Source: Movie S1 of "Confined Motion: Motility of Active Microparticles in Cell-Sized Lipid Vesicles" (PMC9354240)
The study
The authors make a cell-free, synthetic system. Coacervate microdroplets (about 1.2 µm across), coated with the enzyme catalase, are enclosed in giant unilamellar lipid vesicles (GUVs, about 10–50 µm). Hydrogen peroxide serves as the fuel. They track the particles and test how enclosure, fuel concentration, vesicle size and particle concentration affect motility.

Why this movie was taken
It is the condition without hydrogen peroxide, to be compared with a second movie with fuel. It is a single bright-field view with no fluorescence; the large ring is the GUV, with coacervates inside. Particles that start near the GUV centre were chosen for tracking. The red number and the thin coloured line appear to be overlays from the tracking software (label and XY path); the paper does not explain them. Frames are 0.2 s apart, 0 to 26.4 s on the printed clock. Scale bar 15 µm.

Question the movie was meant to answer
How does a catalase-coated coacervate inside a GUV move over time when no fuel is present?

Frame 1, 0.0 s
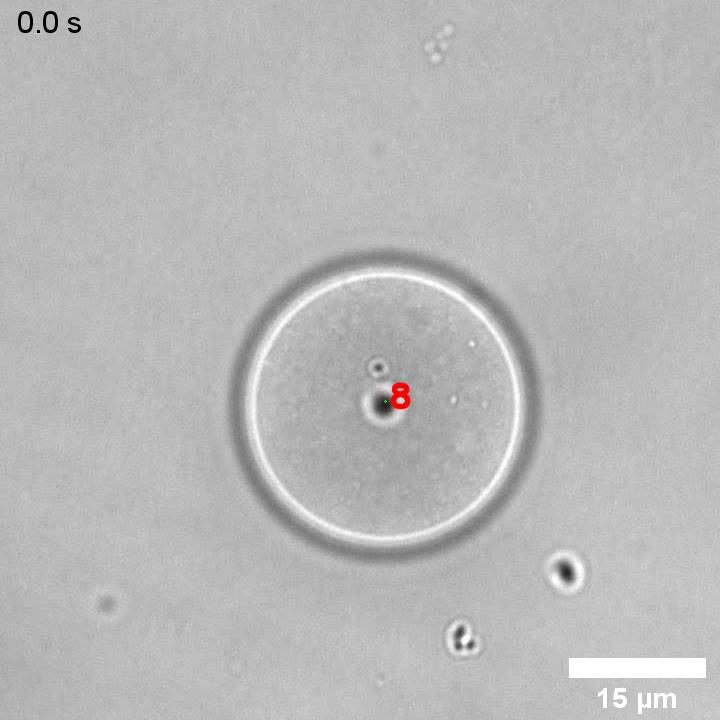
A lipid bilayer encloses a droplet of solution here as a minimal cell model: the giant vesicle is round and smooth-edged, about 29 µm across, with no visible internal structure to push or carry cargo. Inside it sit coacervates, polymer-rich microdroplets coated with catalase. With hydrogen peroxide, catalase makes water and oxygen, and uneven turnover over a particle's surface can propel it. Without peroxide the enzyme has no substrate, so thermal collisions should be the main drive, with the membrane setting the outer limit and its proximity adding drag. This movie tests that passive baseline.

At the start, the tracked coacervate lies almost exactly at the vesicle's centre in projection, more than ten micrometres from the lateral membrane. Its height is unknown; if it is denser than the lumen, it may rest near the vesicle floor. Its dark core spans roughly 2 µm, more than the nominal 1.2 µm, perhaps through defocus or because droplets have merged or clustered. A smaller particle, probably another coacervate, lies about 4 µm away without touching it. Particles and clusters outside the vesicle are probably unencapsulated coacervates, and could reveal shared drift. One frame cannot yet show motion.

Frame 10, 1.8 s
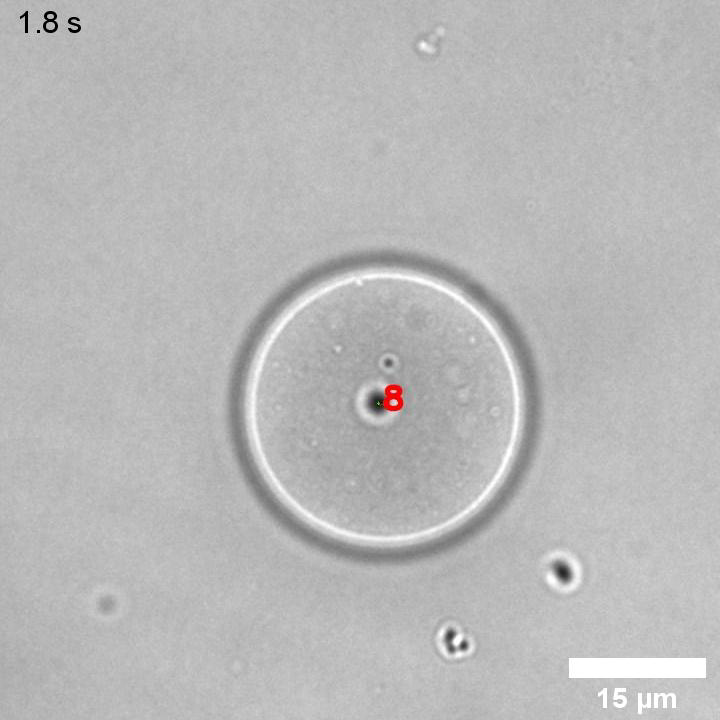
Thermal agitation is enough to explain the tracked coacervate's movement. It wanders in small steps and after 1.8 s has a net displacement of only about 0.7 µm, staying near the vesicle's centre. A passive sphere 1-2 µm across in a water-like fluid would typically diffuse about 1-1.7 µm in the plane over this time, so no propulsion is needed.

The smaller neighbour shifts about 1.2 µm, mostly the opposite way. The pair first draws slightly closer, then ends about 4.6 µm apart. Such independent motion argues against a bond between them or one flow carrying both. Tiny lumen specks reposition even between closely spaced frames, as expected if smaller bodies diffuse faster.

The membrane stays round and in place, so the stage is not drifting. Three outside particles or clusters all move 0.4-1 µm the same way as the tracked coacervate, perhaps from weak external flow or chance. The coacervate is still far from the lateral membrane, so side-wall confinement remains untested.

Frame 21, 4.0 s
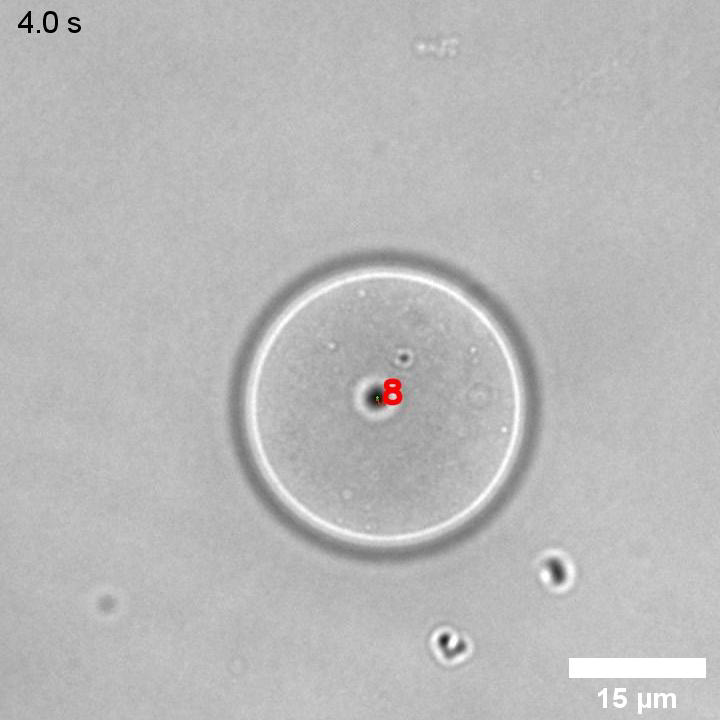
Thermal motion still accounts for the tracked coacervate, which moves only about 0.6 µm net in 2.2 s and lies roughly 1.4 µm from the vesicle's centre. This is below the typical 1.4-2 µm for free diffusion of a 1-2 µm sphere in water, but one short interval cannot distinguish chance from extra drag. Its nearly constant focus suggests little change in height, compatible with settling near the vesicle floor but not proof of it.

The smaller neighbour wanders farther, about 1.8 µm net. It first approaches the tracked coacervate, to roughly 3.8 µm, then retreats to nearly 6 µm before turning partly back. Those reversals favour random diffusion over steady attraction or repulsion, and its greater mobility fits a smaller body.

Outside, a faint cluster opens from a folded shape into a row of small beads, so its members are linked but can move about one another. The two dark clusters continue sideways by about 0.6 µm on the heading they already had, perhaps in a weak external flow, while one defocused particle does not move. The coacervate moves mostly at right angles to them, so it does not obviously share that drift. The lateral membrane remains too distant to confine it.

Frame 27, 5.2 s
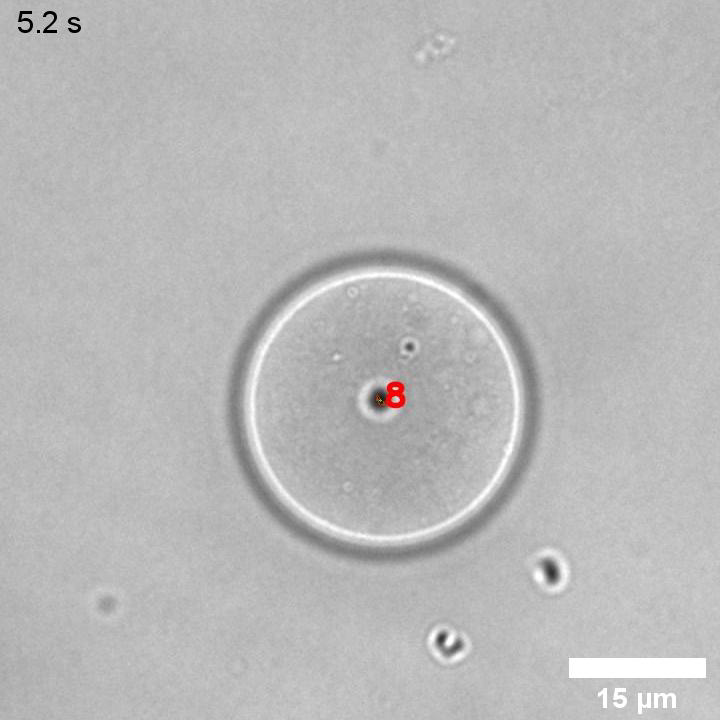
The tracked coacervate continues to jitter thermally without holding a direction. It edges away from the vesicle's centre, then doubles back, ending about 0.4 µm from where it began and now roughly 0.9 µm from the centre. A sustained propulsive push should favour persistence over this interval, so the reversal fits the no-fuel condition, though reversals this small are weak evidence on their own.

Its net displacement is again below the 1-1.4 µm expected for a 1-2 µm sphere in water over 1.2 s. Three low intervals in a row make extra drag more plausible than chance alone, perhaps from a viscous lumen, a nearby vesicle floor, or a particle that is really a merged droplet or cluster.

The smaller neighbour zigzags away by about 1.4 µm, widening the gap to nearly 7 µm. Outside, the two dark clusters keep their earlier heading and have each gone about 1.6-1.7 µm the same way since the start, more than their own jitter would readily give, so a weak flow outside is likely. The vesicle itself has slipped only about 0.1 µm and the coacervate now moves the opposite way, so that flow does not seem to carry the lumen; the vesicle probably rests on the chamber floor.

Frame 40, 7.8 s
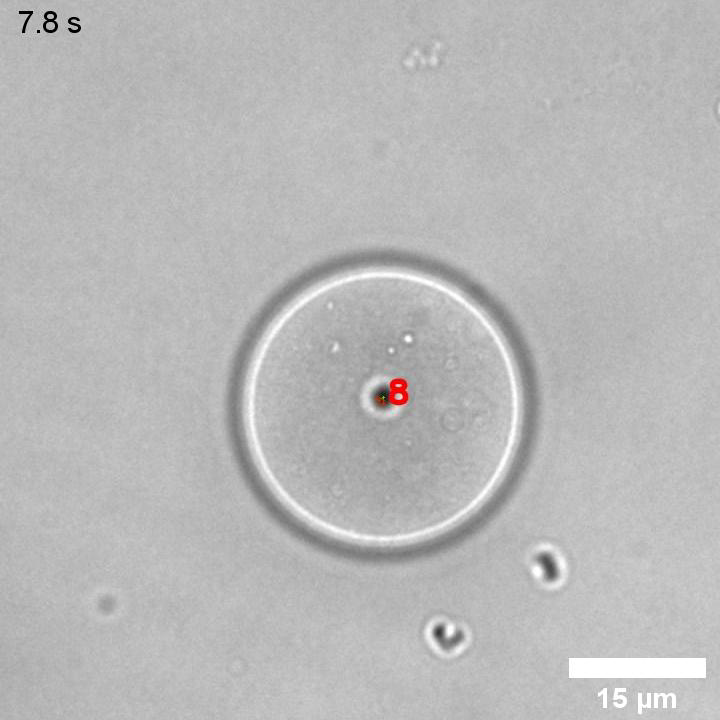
Thermal motion keeps the tracked coacervate nearly in place: it drifts only about 0.4 µm net in 2.6 s, against the 1.5-2 µm typical of a freely diffusing 1-2 µm sphere in water, and still lies about 0.9 µm from the vesicle's centre. This fourth low interval strengthens the case for extra drag. Two compact clusters outside the vesicle also move just 0.6-0.7 µm, so a viscous lumen need not be the cause; large effective size or settling near a surface could slow particles on both sides of the membrane.

The smaller neighbour shows that motion here is three-dimensional. It moves only about 0.9 µm in the plane, but after about 7 s its dark core gives way to a faint ring and then a bright spot, as expected if it crosses the focal plane. Its direction in height cannot be read. The tracked coacervate's contrast holds steady, consistent with a heavier body staying near the vesicle floor while a smaller one wanders vertically.

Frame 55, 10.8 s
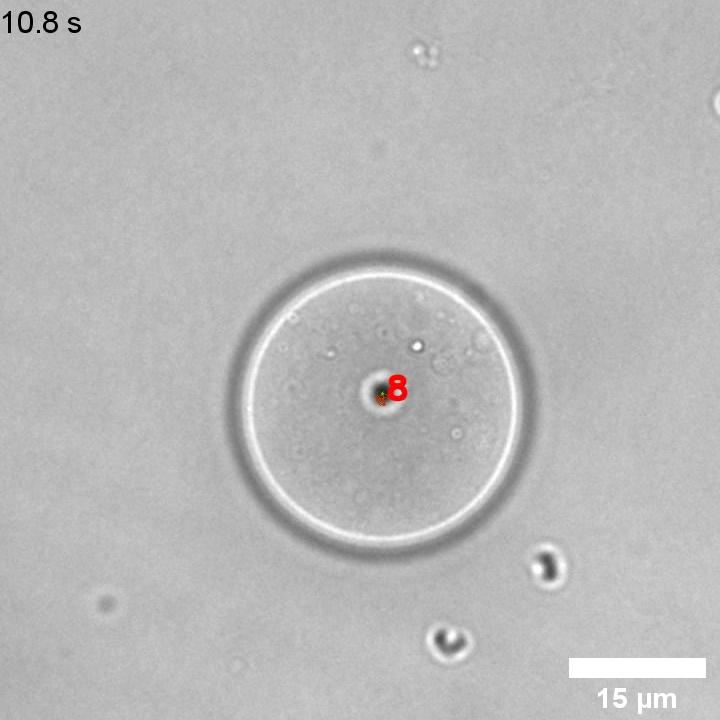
Thermal jostling still accounts for the tracked coacervate, which steps about half a micrometre sideways within the first 0.6 s, then returns while creeping outward. Its net shift is roughly 0.5 µm in 3 s, leaving it about 1.5 µm from the vesicle's centre and some 13 µm from the lateral membrane.

Taking all the motion so far gives rough diffusion coefficients of 0.045 µm²/s for the tracked coacervate and 0.2 µm²/s for its neighbour, which moved about 1.2 µm this time. A 2 µm sphere in water should reach about 0.2, so the neighbour shows that the lumen is not strongly viscous. The tracked coacervate's slowness is therefore more likely local: probably larger effective size plus drag near the vesicle floor, or weak membrane adhesion.

The neighbour stays a bright spot, so it probably remains beyond the focal plane it crossed earlier. Outside, one dark cluster shifts about 0.8 µm and another barely moves, so the earlier common heading is not kept up. The faint cluster folds from an open zigzag into a compact ring of beads, as a loosely jointed chain would under thermal motion.

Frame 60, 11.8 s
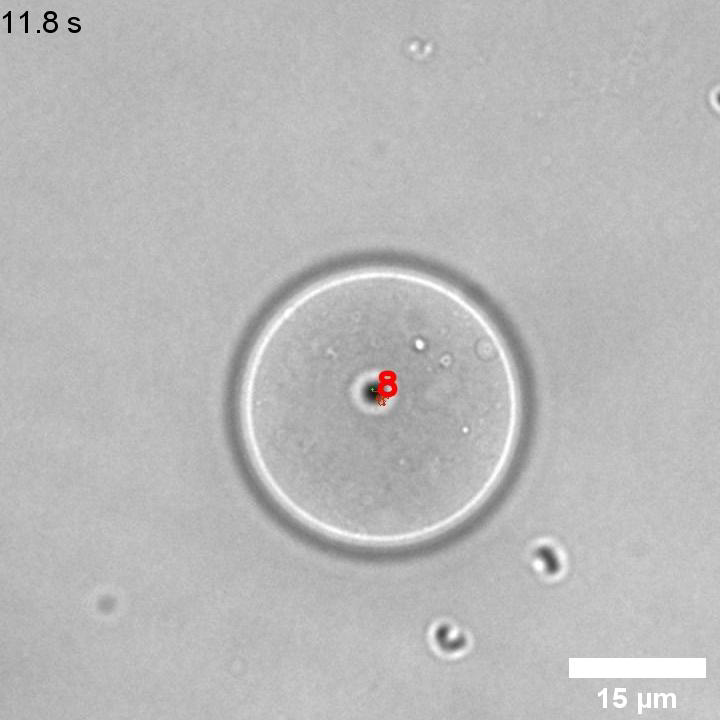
Thermal kicks carry the tracked coacervate about 1 µm in 1 s, its largest net shift so far, leaving it nearly 2 µm from the vesicle's centre. It moves by a few tenths of a micrometre for 0.6 s, then goes about 0.7 µm sideways over the last 0.4 s in two steps the same way. Free diffusion of a 1-2 µm sphere in water would give about 0.9-1.3 µm per second, so no propulsion is needed.

This run lifts the rough diffusion estimate from about 0.045 to 0.05 µm²/s, and it makes firm adhesion to an immobile patch of membrane unlikely. Weak or intermittent surface drag remains possible. The vesicle also slips about 0.14 µm the same way, which accounts for only a small part of the run.

The neighbour moves only about 0.3 µm, a reminder that single intervals rank mobility poorly. Another small lumen body changes from a ring to a bright point, probably by moving vertically through focus. Outside, several clusters shift 0.4-0.8 µm in a similar direction, perhaps in weak flow, but the coacervate's run is nearly perpendicular to theirs.

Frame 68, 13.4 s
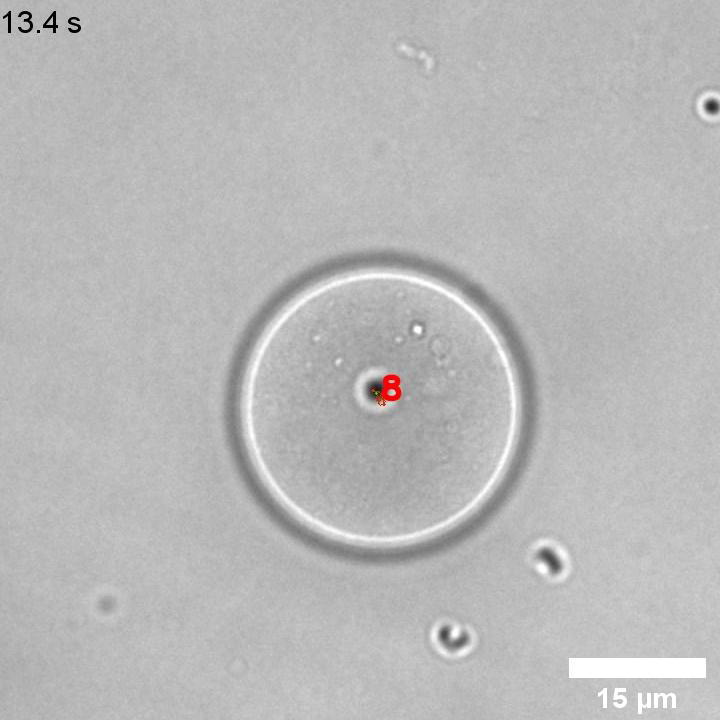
Thermal motion partly undoes the tracked coacervate's earlier sideways run. It jitters in steps of up to about 0.25 µm with no single dominant move, for a net shift of about 0.4 µm back toward its earlier path, about 2 µm from the vesicle's centre. A driven particle would more likely have kept going, although one reversal is weak evidence. Free diffusion of a 1-2 µm sphere in water would give roughly 1.1-1.5 µm over 1.6 s, so extra drag remains plausible.

The neighbour moves about 1.7 µm and is now roughly 8 µm away. Other small lumen bodies turn into rings or fade, probably by diffusing vertically out of focus, so the lumen still permits fast three-dimensional motion.

Outside, the folded bead cluster opens again, through a V, into a chain about 4 µm long, so it folds and unfolds without its beads merging or parting. Two darker clusters shift only about 0.2-0.4 µm, while a single round particle, partly out of view at first, moves about 1.6 µm largely the opposite way, which weakens the idea of shared flow.

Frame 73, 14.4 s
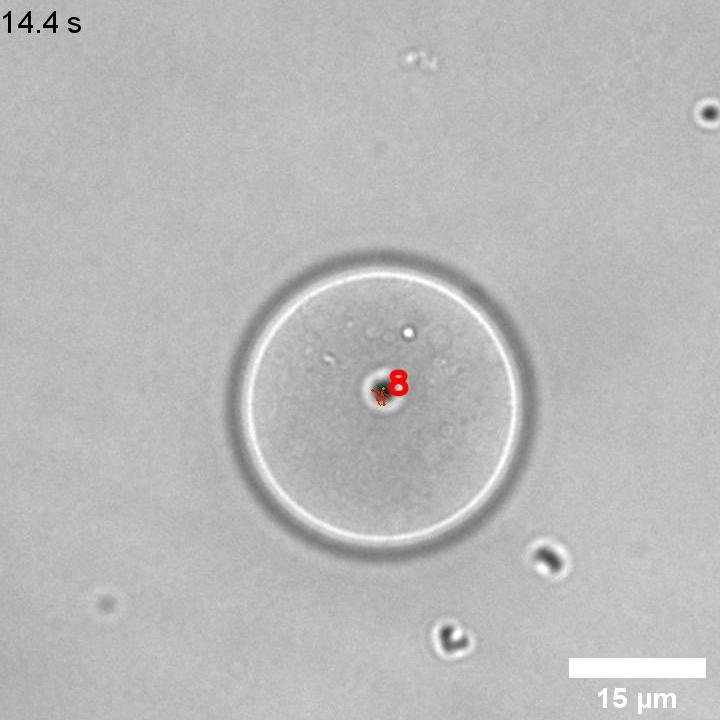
Thermal kicks again move the tracked coacervate without giving it a heading. It drifts about 0.6 µm over 0.8 s, sideways and slightly back toward the vesicle's centre, then steps about 0.5 µm sideways and outward in the last 0.2 s, for a net shift of about 0.85 µm that leaves it roughly 1.8 µm from the centre. Free diffusion of a 1-2 µm sphere in water predicts 0.9-1.3 µm in 1 s, so neither propulsion nor extra drag is needed here. Adding this step raises the rough diffusion estimate to about 0.06 µm²/s. That is still below the 0.2 expected for a 2 µm sphere, but too few displacements contribute for a firm claim of drag.

The neighbour moves about 1.1 µm back, shrinking the gap from about 8 to 7 µm. This reversal argues against steady repulsion. A small lumen body flashes as a bright point and then becomes a faint ring, probably by diffusing vertically through focus.

Outside, one cluster turns from a crescent to a heart-like outline and the faint chain shortens, probably by tumbling or flexing, while another cluster hardly moves.

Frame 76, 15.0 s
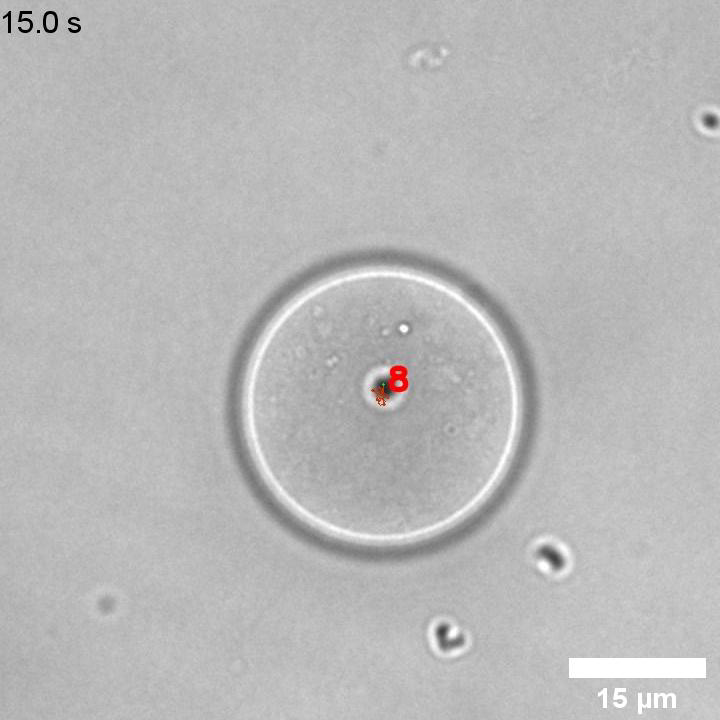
Thermal motion keeps the tracked coacervate jittering without a heading. It ends about 0.3 µm from its start, roughly 2 µm from the vesicle's centre, where free diffusion of a 1-2 µm sphere in water would give about 0.7-1 µm over 0.6 s. It slips back toward the centre, then moves outward in two steps; its halo moves about 0.25-0.4 µm each time, whereas the overlaid path zigzags by 0.5-0.9 µm. The reversal is therefore real, but about half of the drawn zigzag is probably localisation error.

The smaller neighbour moves about 0.7 µm but stays near 7 µm away, giving no sign of attraction or repulsion. An elongated lumen speck resolves into two points, probably a loose pair rotating or drifting through focus.

Outside, the faint chain curls into a more open arc, so its particles seem flexibly joined. A single round particle moves about 0.8 µm opposite to the coacervate, against a shared flow.

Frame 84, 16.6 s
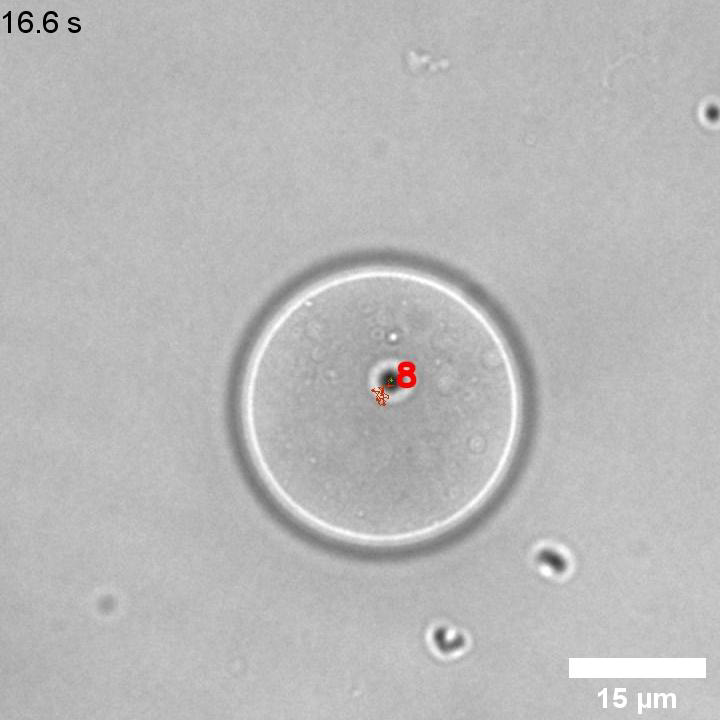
Thermal motion carries the tracked coacervate about 1 µm outward in 1.6 s, to roughly 2.9 µm from the vesicle's centre, the farthest at any of these time points. Its halo shifts too, so this step exceeds tracking error. The coacervate moves outward and sideways for 0.6 s, slips back about 0.25 µm, then goes outward again. Free diffusion of a 1-2 µm sphere in water gives about 1.1-1.5 µm here, so no propulsion is required. The rough diffusion estimate stays near 0.07 µm²/s, still compatible with modest extra drag. More than 11 µm of lumen separates it from the nearest side membrane, so side-wall confinement remains untested.

The neighbour moves about 1.4 µm toward it, shrinking the gap from nearly 7 to 5 µm. After earlier retreats, this looks like random wandering rather than attraction. Another lumen body sharpens to a bright point, then spreads into a widening ring within a second, probably diffusing vertically through focus.

Outside, a round particle moves about 0.8 µm while two dark clusters shift slightly the opposite way, again against shared flow.

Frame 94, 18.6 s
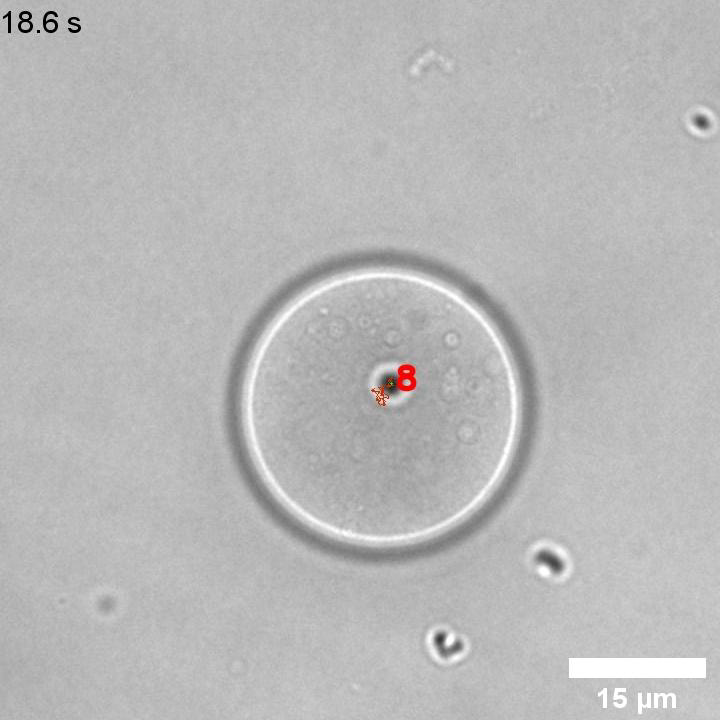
Thermal motion leaves the tracked coacervate almost where it was: it slips about 0.3-0.4 µm back toward the vesicle's centre near 17.4 s, then stays within small jitter, about 2.7 µm from the centre. Free diffusion of a 1-2 µm sphere in water would give about 1.3-1.8 µm in 2 s, so the running estimate slips back to roughly 0.06 µm²/s. The earlier outward creep therefore did not persist, and modest extra drag remains plausible.

The neighbour loses its bright core within about a second and becomes a faint ring, still about 5 µm away. It has probably diffused vertically farther from focus, although similar rings nearby make its identity less certain. Another lumen body sharpens and blurs again while moving about 1.5 µm, so the lumen still allows rapid three-dimensional motion.

Outside, the particle I called round turns elongated as it moves about 1.6 µm, so it is probably a pair or small cluster that rotated. The two dark clusters move only 0.3-0.5 µm.

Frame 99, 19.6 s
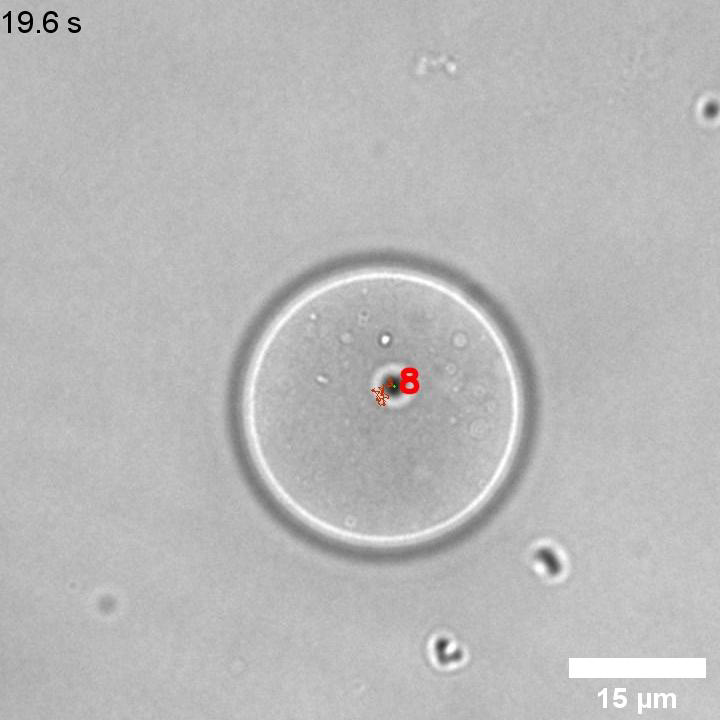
Thermal motion again moves the tracked coacervate only slightly. It creeps outward about 0.2 µm over 0.8 s, then shifts about 0.4 µm in the last 0.2 s, mostly back toward the vesicle's centre, ending about 2.6 µm from it and only 0.3 µm from where it began. Its halo moves too, so the step back is probably real, though small. Free diffusion of a 1-2 µm sphere in water would give about 0.9-1.3 µm in 1 s, so the estimate stays near 0.06 µm²/s.

The faint ring I took for the neighbour regains a bright core by about 19.2-19.4 s, while moving about half a micrometre in the plane. It probably diffused back toward focus, so its earlier fading was reversible vertical wandering, not steady settling. Another lumen body sharpens into an elongated spot, perhaps a pair.

Outside, the particle that looked elongated becomes rounder as it moves about 1.7 µm, fitting a rotating pair or small cluster. The heart-shaped cluster shifts about 0.7 µm nearly the opposite way, against shared flow.

